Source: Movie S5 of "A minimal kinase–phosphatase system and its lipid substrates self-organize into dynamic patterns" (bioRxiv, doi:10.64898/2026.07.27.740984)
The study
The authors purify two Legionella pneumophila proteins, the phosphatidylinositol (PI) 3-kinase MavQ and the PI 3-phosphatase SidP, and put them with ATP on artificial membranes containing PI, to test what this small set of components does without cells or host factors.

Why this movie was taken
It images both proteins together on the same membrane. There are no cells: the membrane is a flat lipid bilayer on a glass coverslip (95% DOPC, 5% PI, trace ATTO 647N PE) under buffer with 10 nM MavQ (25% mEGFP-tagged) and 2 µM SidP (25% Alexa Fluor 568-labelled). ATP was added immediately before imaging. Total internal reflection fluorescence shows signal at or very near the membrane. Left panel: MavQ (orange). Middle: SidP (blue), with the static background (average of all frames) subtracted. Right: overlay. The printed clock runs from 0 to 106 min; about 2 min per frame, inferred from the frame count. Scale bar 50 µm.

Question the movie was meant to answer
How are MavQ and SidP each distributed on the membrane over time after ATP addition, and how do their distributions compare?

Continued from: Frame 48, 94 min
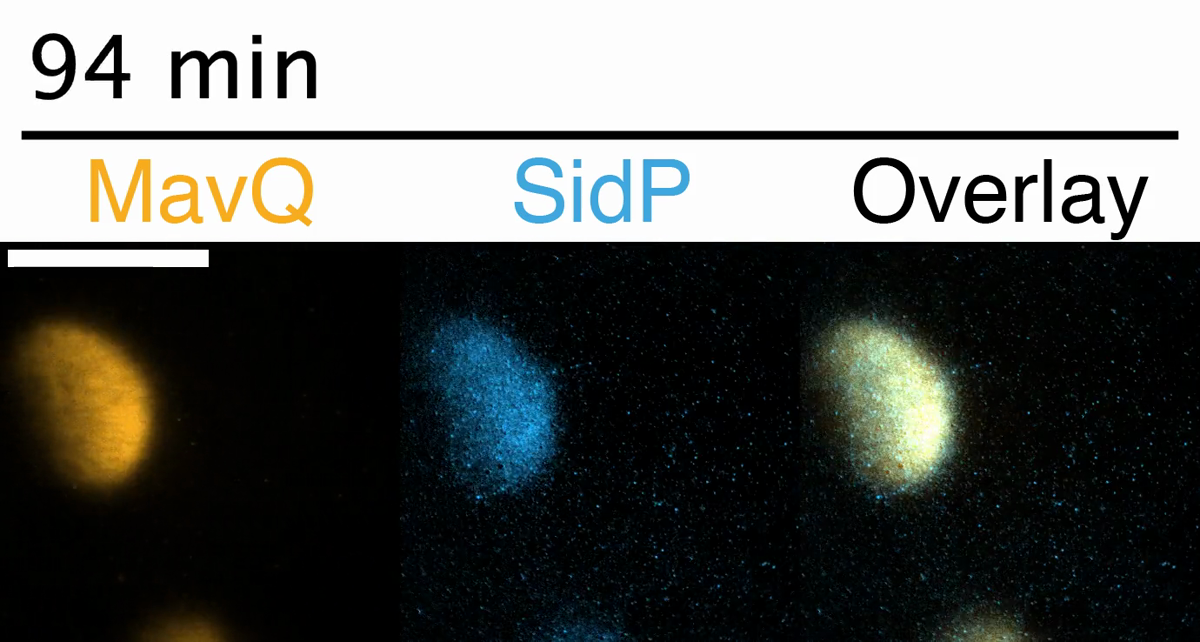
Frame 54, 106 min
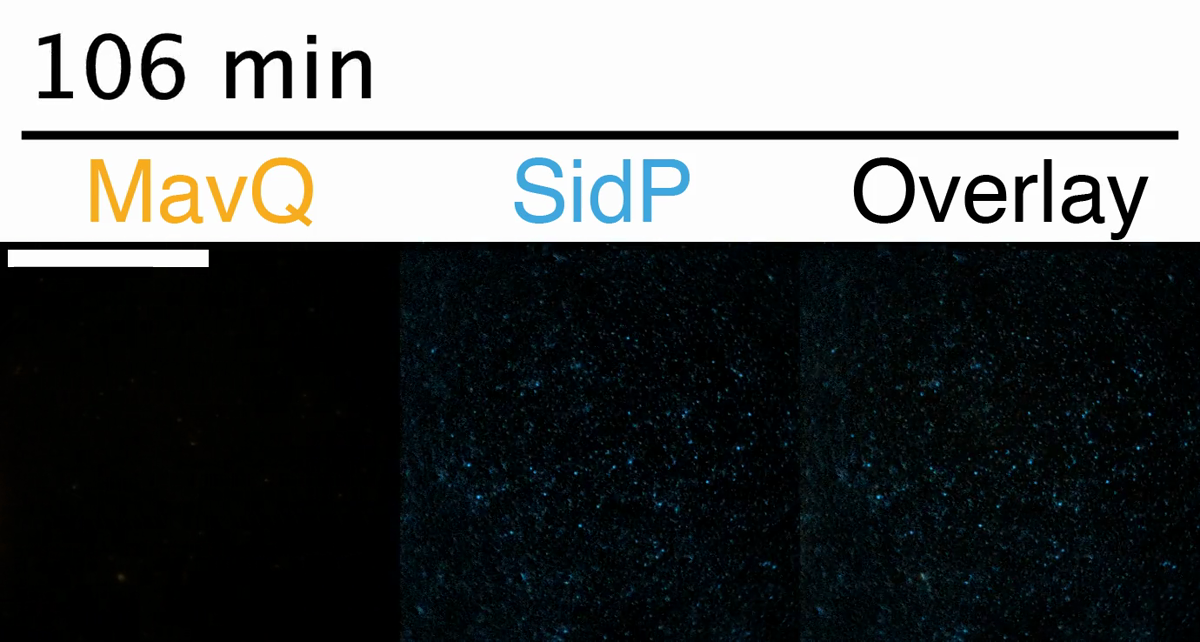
The last MavQ-SidP patch leaves or dies at the left border, and the membrane returns to a wave-free state. Its rear clears both proteins at about 4 µm/min, rising to roughly 5-6 by 102 min, while its upper end withdraws and its height falls from about 43 to 28 µm by 100 min. The rear focus tightens by 98 min, set slightly inside a SidP-tinged rim, then fades. With its MavQ front out of view from 96 min, I cannot tell exit from collapse.

The lower dome grows slightly by 96 min but is gone by 98 min, so that arrival did not develop.

At 104-106 min MavQ is nearly absent apart from faint fixed spots. SidP shows puncta that now hold their positions, but not the set seen at the start, probably newly adsorbed protein or clusters, so SidP's extended domains depended on waves. This could be a local pause between waves or a decline in ATP or protein. In the same study's companion recordings of the complete system (Movies S3 and S11), MavQ patterns persist to 180 min, which makes general exhaustion less likely, although conditions may differ. Overall, SidP broadly overlaps MavQ but lags its advancing front, consistent with self-amplified PI3P synthesis followed by delayed removal.

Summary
MavQ and SidP, with ATP and a PI-containing bilayer, generate travelling waves without cells or host factors. At 0 min the membrane holds almost no MavQ and only scattered SidP puncta. By 4 min a MavQ patch has cleared at its centre, leaving a weak band that turns back and breaks into two domains by 10 min; brighter waves also enter from outside the field. In the mature waves MavQ spreads first as a diffuse margin, SidP fills in behind, and both leave at a sharper rear, mostly moving at 4-6 µm/min. Probably MavQ amplifies its own recruitment through PI3P, and delayed SidP activity restores PI, which lets membrane be re-invaded. PI3P is unlabelled here, but in a companion recording (Movie S11) a PI3P probe tracks MavQ and is richer at fronts than at rears for the same MavQ signal. Without SidP (Movie S3) MavQ spreads without clearing.

Waves fuse when they meet (22, 30 and 40 min), break (10, 38 and 74 min) and shrink into compact patches. Several small patches disappear (about 72, 80 and 88 min). By 104-108 min no wave remains in view. A local pause is more likely than exhaustion of ATP or protein, because companion recordings keep their patterns to 180 min, though conditions may differ.

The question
The movie answers the distribution question clearly, but the mechanism only partly. Both proteins go from no large-scale pattern (0 min) to shared bands and patches that travel, merge and vanish, ending wave-free (104-108 min). They overlap broadly but not exactly: MavQ extends beyond SidP at advancing edges, SidP is richer behind, and both end together at the rear (14, 30 and 72 min). At dim edges with equal MavQ signal, SidP is about 1.4-1.6 times higher where MavQ is falling than where it is rising, so the offset is not just a display threshold. The first weak band is an exception: its receding edge is SidP-poor (6-8 min). At 46 min the right-hand domain has nearly twice the SidP-to-MavQ signal of the left patch, so their ratio also varies. Background subtraction hides any constant SidP layer, and two-minute sampling limits lag estimates.

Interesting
1. MavQ forms dense foci at free ends or rears, sometimes without fusion (46, 54-58, 86-90 min), despite abundant SidP. Local kinase recruitment may temporarily outpace removal. The foci are clear, though MavQ often reaches the display ceiling in them, and the cause is uncertain. Test with a PI3P sensor, FRAP and self-recruitment-deficient MavQ.

2. Small patches covered by SidP almost to the rim vanish (80, 88 min). A minimum size or MavQ-only margin may be needed to survive. Moderate confidence: few examples, and gentle curvature did not save the arched band. Test with patterned bilayers of defined size and SidP titration.

3. A faint MavQ spot at 0 min, around which the first wave arose, fades by 4 min. A spot at the same site returns from about 76 min and is brightest at 106-108 min, yet it starts no wave by the end. It may be a defect or cluster that binds MavQ when no PI3P wave competes, and that nucleates only under early conditions. Low confidence: one site. Test by re-adding ATP, or fresh protein separately, and by seeding artificial MavQ or PI3P spots.

